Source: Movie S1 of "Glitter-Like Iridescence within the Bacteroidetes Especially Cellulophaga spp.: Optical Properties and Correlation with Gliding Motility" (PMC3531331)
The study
The authors compare colonies of marine and terrestrial Bacteroidetes, including all Cellulophaga species, on several culture media. They record the colours of the colonies, measure reflected light at different angles, and inspect colony edges for gliding, a movement over surfaces without pili or flagella, to test whether the two traits are linked.

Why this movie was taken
It is a close view of the edge of a colony of the marine bacterium Cellulophaga lytica CECT 8139 (not the mutant), a strain already known for iridescent colonies, grown on Cytophaga agar. A small block of agar carrying the colony was cut out and inverted on a coverslip. Single panel, phase contrast, no fluorescent marker; the dark rods are bacteria. A 40× or 100× objective was used; which one is not stated for this movie. The caption gives 1 minute, one photo every 3 s, but the file has about 60 frames, so the true interval is uncertain. No clock or scale bar.

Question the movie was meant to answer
Do cells at the colony edge move, and if so, how and where in the field?

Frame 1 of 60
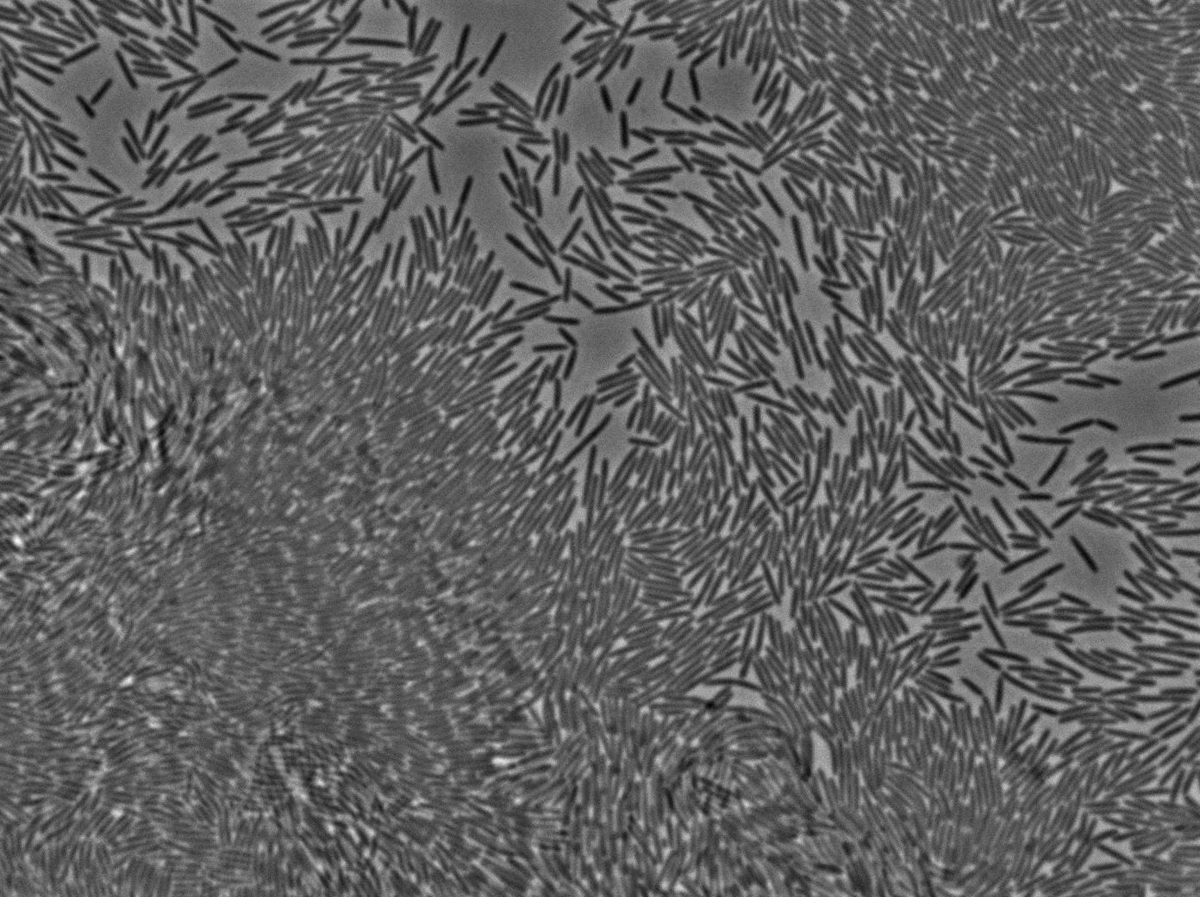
The Cellulophaga lytica cells at this colony margin pass from a crowded, stacked interior into a looser monolayer, and the experiment asks whether individual rods there travel under their own power. They have no flagella or pili for this. In the related Flavobacterium johnsoniae, motors in the cell envelope, driven by the proton gradient [PMC8986121], carry surface adhesins such as SprB along a looping track; where an adhesin grips the substrate, the cell slides along its long axis. C. lytica probably uses similar machinery, and gliding of this kind could let a colony spread faster than growth alone would push it.

In the interior, rods pack side by side into aligned domains, and blurred, overlapping textures suggest stacked layers. Beside it, small rafts of parallel rods point in different directions around cell-free pockets of agar, with a few rods lying alone. On the far side of the pockets the monolayer closes up again into another dense domain, so the open ground is enclosed and the colony's outermost boundary is not obviously in view. Side-by-side alignment can arise from crowding, growth or gliding, so this frame cannot separate them. The open pockets offer the clearest test: gliders should advance lengthwise and independently, whereas drift from the inverted agar block would carry neighbours together.

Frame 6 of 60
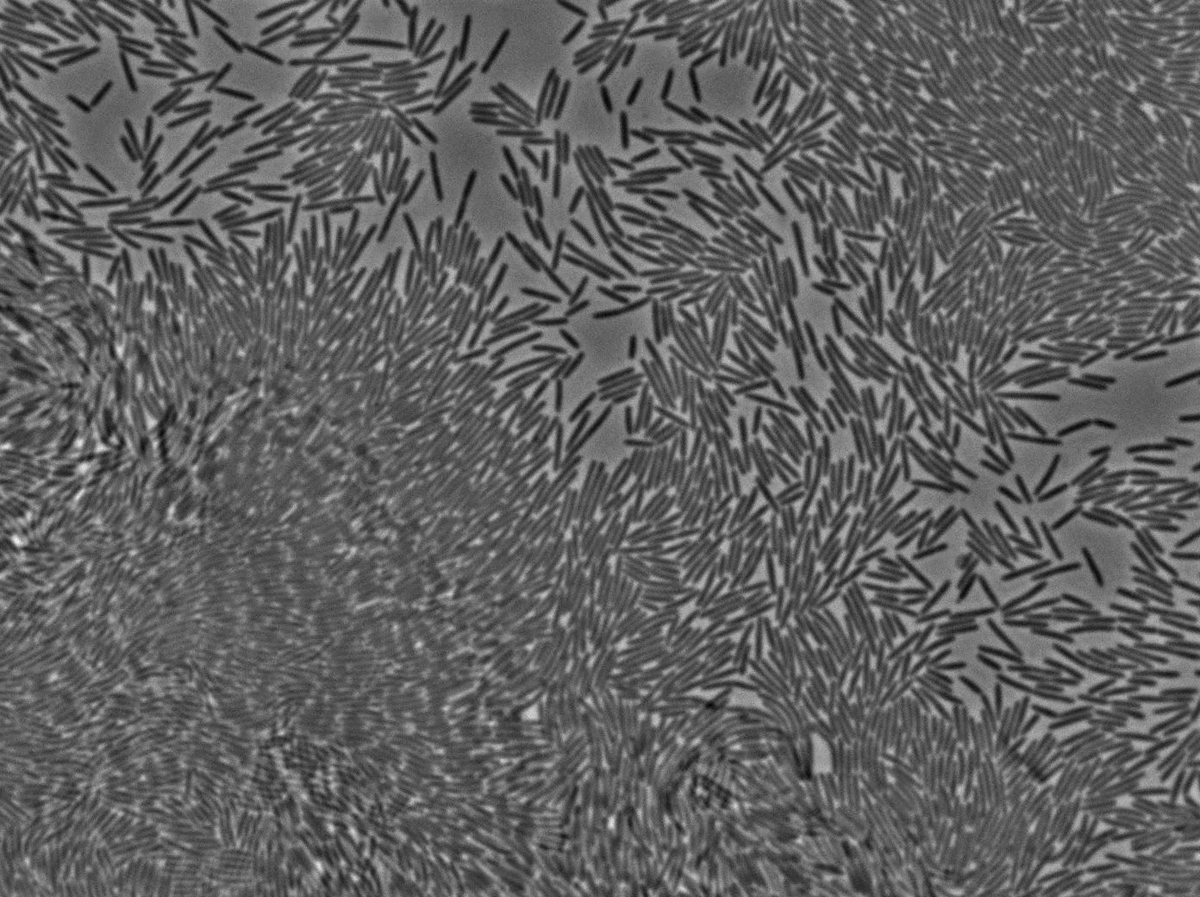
Cells in the *C. lytica* fringe are moving independently: some rods slide and re-sort among neighbours that hardly move, which whole-block drift cannot produce. Beside the central pocket, rods regroup, and one short rod slides out to lie alone in the open space. Near the upper channel, a small raft has splayed into a fan. Crowded cells move as well: in the dense monolayer beyond the pockets, parallel rods creep along together as a stream, roughly a tenth to a fifth of a cell length in this interval. These shifts mostly follow the rods' long axes and occur over about 15 s at the nominal interval, far too fast for growth, so they fit gliding, although neighbours may also push one another.

Several isolated rods in the upper pocket barely move, while the lone rod in the right-hand pocket shifts slightly and pivots. The rafts that border the upper pocket, and the packed rods in a belt between it and the stream, are equally still. Lack of neighbours therefore cannot explain the immobility; a shared local condition, such as firmer adhesion or drier agar, might.

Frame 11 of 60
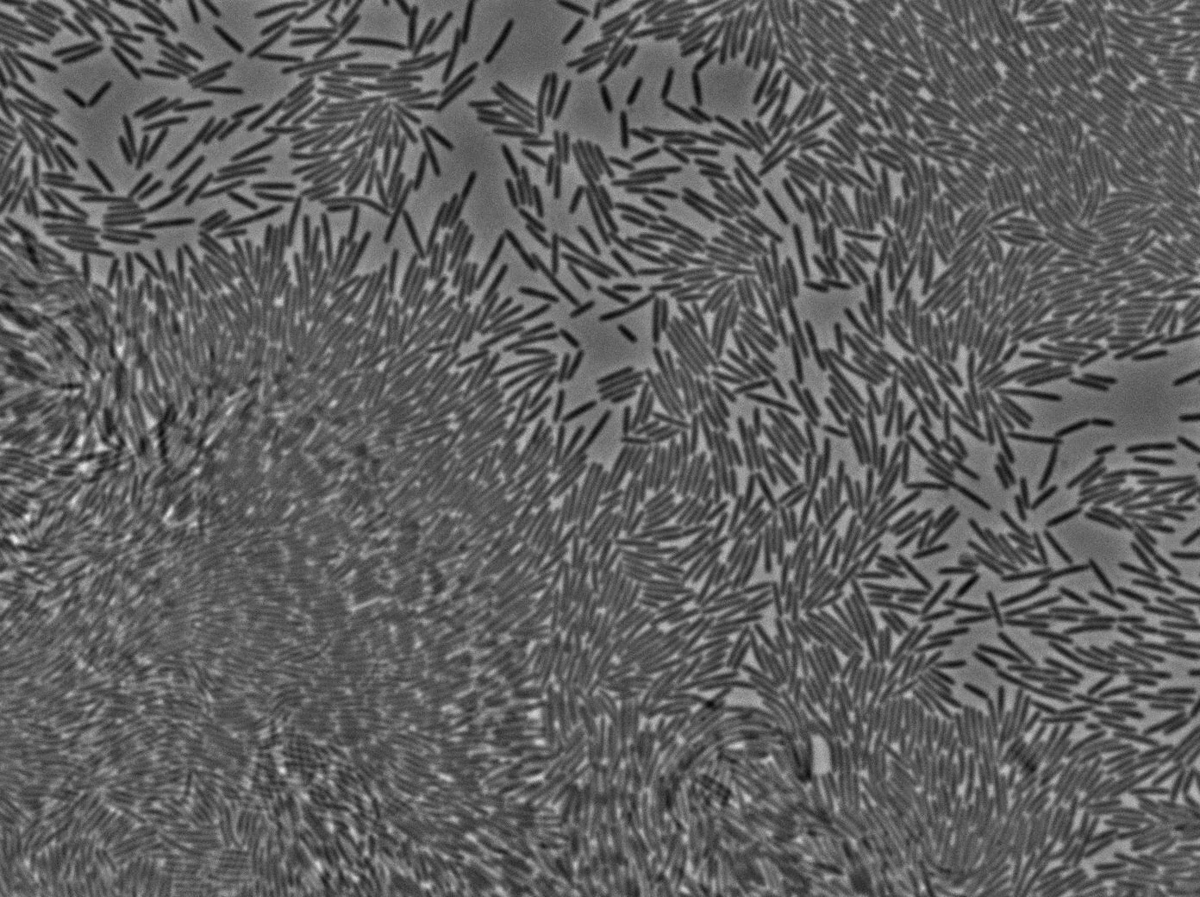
Rods at the packed domain's outer margin now push locally into the cell-free channel. They stand end-on to the open agar, and several slide forward between their neighbours. At the channel's mouth a small raft closes in on a lone rod that scarcely moves itself, so neither drift nor the block sliding explains the advance. Nearby, rods shift and turn toward the fan-shaped raft. Because each cell moves mainly along its length, its neighbours probably act as rails, so that several rods advance side by side; pushing from behind may contribute.

Single cells differ. The lone rod in the central pocket swings from upright to oblique, and the right-hand one slides and pivots toward the pocket's edge, whereas the scattered rods in the upper pocket remain fixed, together with the rafts around them. Pivoting suggests attachment at one point, with force applied off-centre. Because touching and isolated cells are immobile in the same area, the cause there is probably local rather than a fault in single cells. A small clearing has also widened within the right-central monolayer, so cells are redistributing, not simply filling space.

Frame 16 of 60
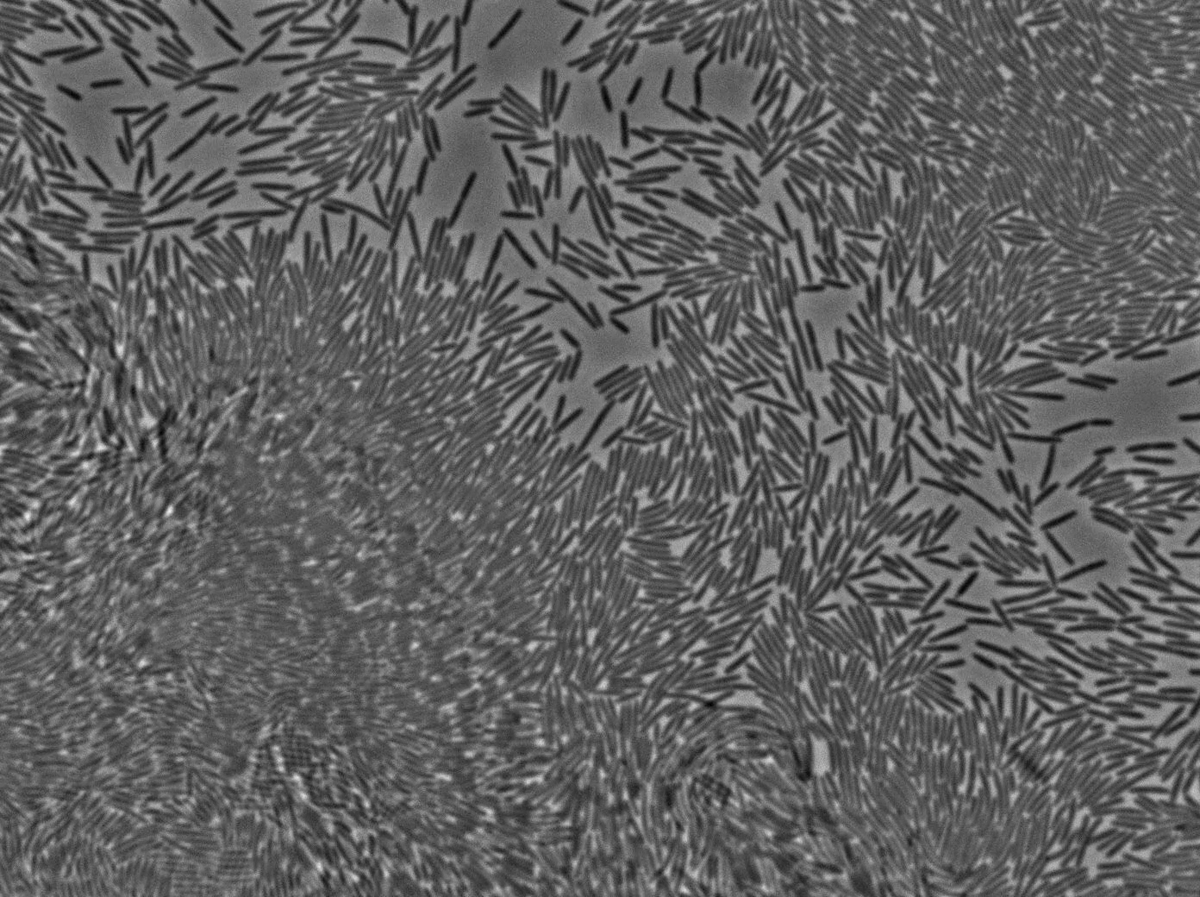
Gliding here rearranges cells more than it extends the packed domain. Its front exchanges rods but gains almost no ground along the channel, and at its mouth the raft that had closed in on the lone rod has drawn back, leaving that rod isolated. The advance was local and partly reversed. Rods probably reverse direction, as gliding Bacteroidetes are known to do, though neighbours could also displace them. At the central pocket's lower end, by contrast, rods keep advancing and narrow the gap.

The fan-shaped raft partly loses its radial order as rods swing into oblique, more parallel files, so alignment is repeatedly remade. In the far-left pocket, two rods that formed a V separate and one turns. In the right-hand pocket, cells change places: the lone rod slides into the pocket's lower border and joins the rods there, while a rod that had lain nearly crosswise slides in and tilts to the opposite slant. Those in the upper pocket still hardly move, so activity differs from place to place even without crowding.

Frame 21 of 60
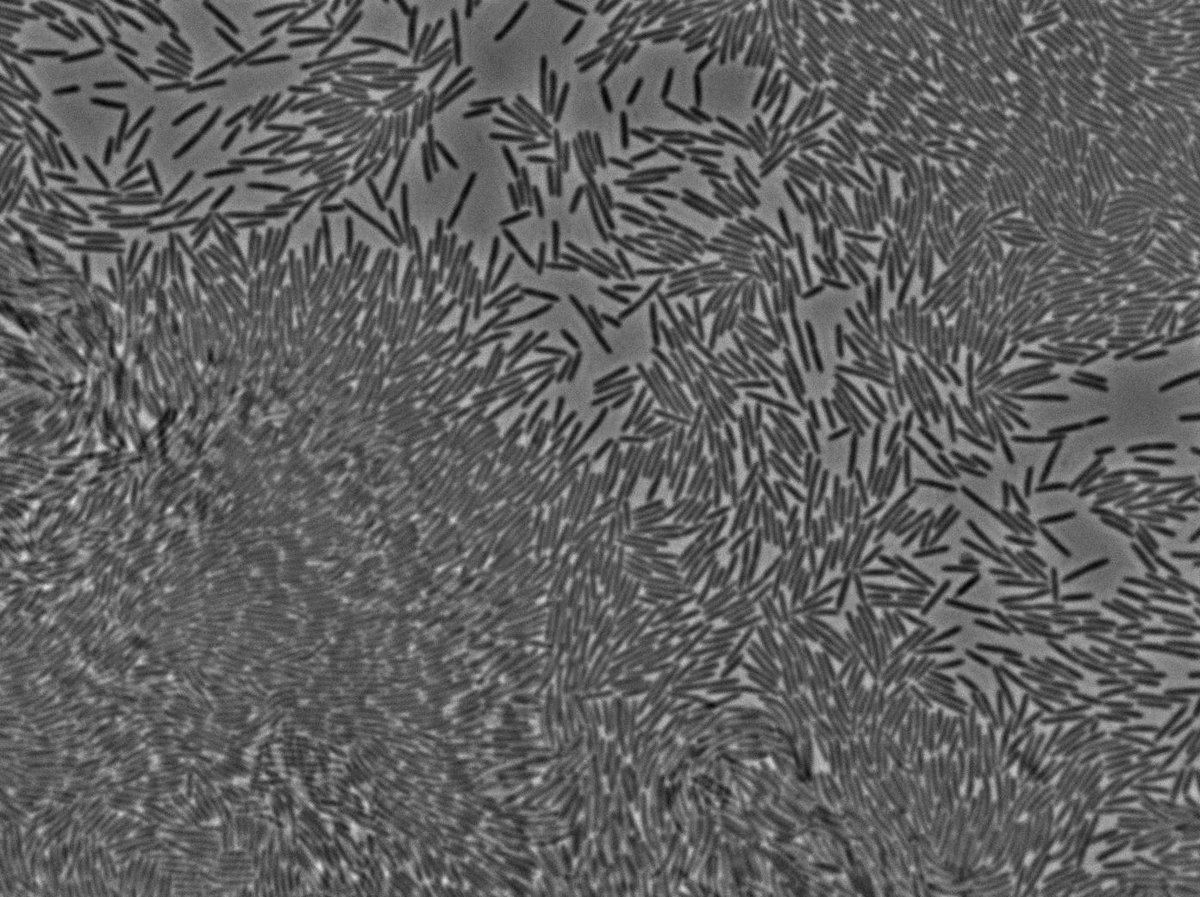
The fringe keeps exchanging cells without net advance: rods leave one group and join another while the packed front holds its line. At the upper channel's edge, two rods slide out of the neighbouring raft side by side, then splay into a V beside the lone rod, which stays put. Along the far-left pocket, a compact stack of parallel rods loosens into staggered files, as expected if neighbours glide past one another lengthwise rather than being pushed as a block. In the central pocket, rods have swung and slid into a new V, so its border is still being remade.

Gaps are equally transient. A bright gap deep in the packed zone narrows over the last few frames and nearly closes, while a clearing in the right-central monolayer opens wider. Crowded cells therefore remain mobile. Interior texture also sharpens where it was featureless, perhaps from layers shifting, though focus could do this. The upper pocket's isolated rods still hardly move, which fits firm attachment or inactive motors.

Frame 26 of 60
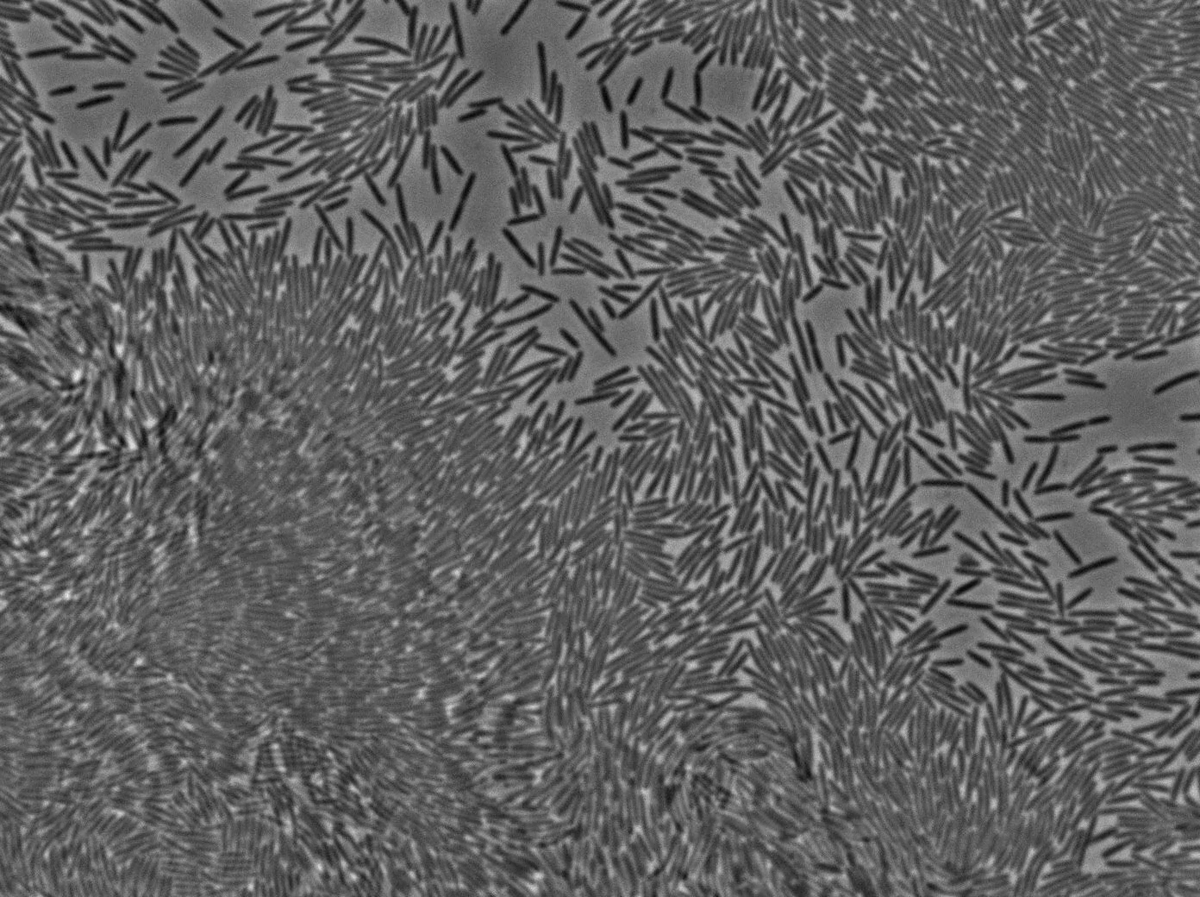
Rods in the far-left pocket now change partners in small groups. Beside the raft that borders it, a few obliquely lying rods swing upright over several frames and settle as a compact parallel trio, partly separated from the files they had lain in. Farther along that pocket, another handful gathers into a short fan. Gliding cells that touch along their sides probably hold alignment through contact, so they can turn together while still sliding singly, but a push from a neighbour could also start the turn.

The packed front still gains little ground. Its upright rods shuffle lengthwise, and at the corner nearest the channel they form a tighter palisade. A small gap opens just behind the front by frame 25 and remains, as expected if rods slide away faster than others replace them. The V beside the lone rod persists, while that rod and the upper pocket's isolated rods hardly move, so mobility remains strongly uneven from cell to cell.

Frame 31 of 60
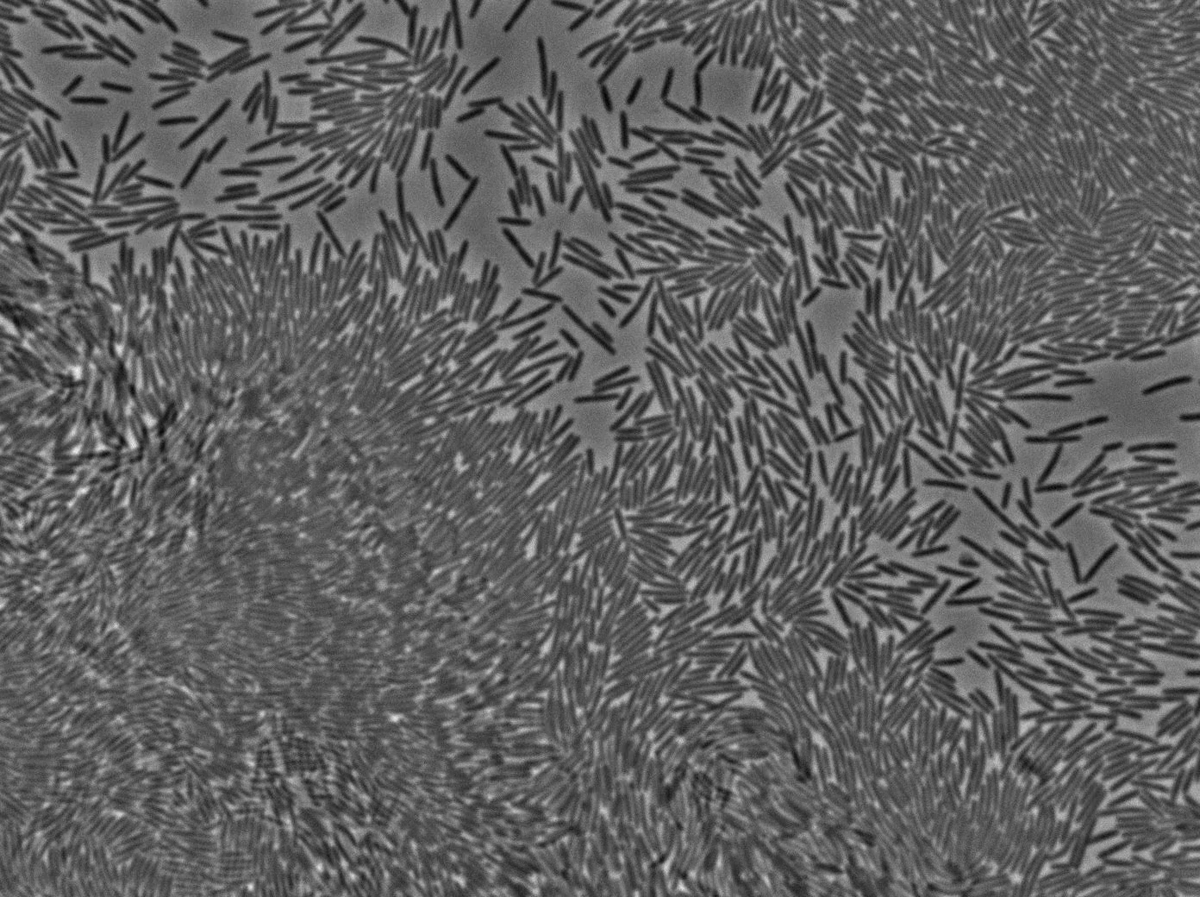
Gliding is now reshuffling the fringe mainly through cells meeting end to side, which creates splays and small gaps rather than longer files. In the monolayer below the central pocket, rods running crosswise meet the upright file of the packed domain. By frame 29 one rod at that junction stands out between narrow cell-free slits, with a fan spreading beside it. Cells arriving from two directions cannot share one alignment, so they probably deflect one another there. To the right of the central pocket, a few rods also close into a triangle around a small gap.

At the pocket's lower end, the packed rods draw level and the notch deepens, so this border retreats as well as advances. In the channel, the shorter rod of the V slides on until its tip meets the end of the long lone rod, at about frames 28–30; those two now form a new V, and the curved rod that had been its partner is left standing apart. Another V forms in the right-hand pocket as one rod steepens. The upper pocket's isolated rods remain nearly fixed, so these turns are not drift of the block.

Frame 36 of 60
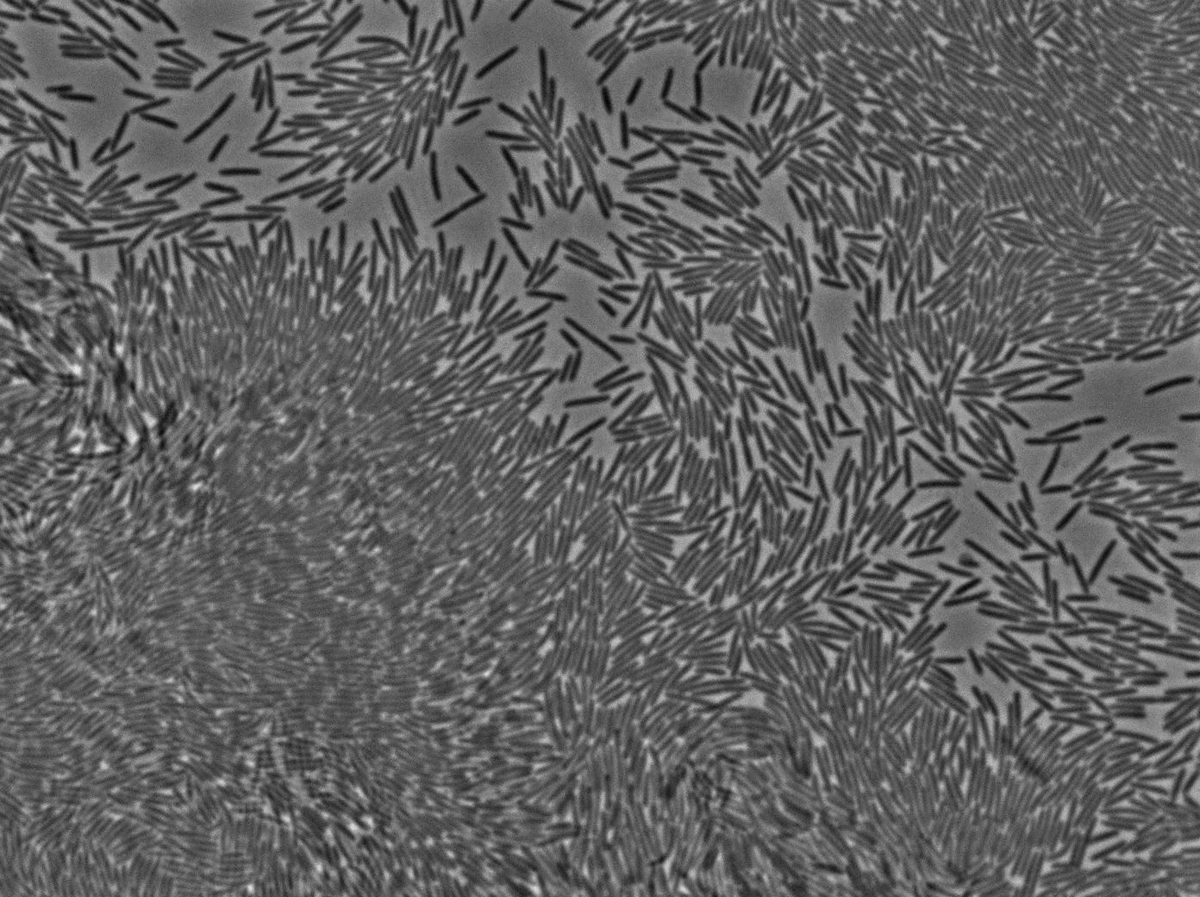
Rods at the packed front are now leaving it in small groups rather than advancing as a line. From about frame 34, a few parallel rods stand forward in the channel between the front and the fan-shaped raft, with open agar beside them, while the rest of the palisade holds its place. Sliding along the length while keeping side contact would produce this. A rod from the raft may have joined them, so a pure sally from the front is not certain.

At the central pocket's lower end, rods now fill most of the notch, so this border moves back and forth. In the channel, the long lone rod, nearly still since the start, begins to turn from about frame 33 and swings from steep to shallow, while the short rod touching its tip barely turns. The long rod is about twice the usual length and narrows at its middle, so it is probably a cell close to division, and it turns about a point along its own body, which suggests a grip there.

Deeper in the stacked zone, the fine texture keeps sliding sideways as a sheet by a small fraction of a cell length, so crowded cells are moving together there too. The upper pocket's isolated rods still do not move.

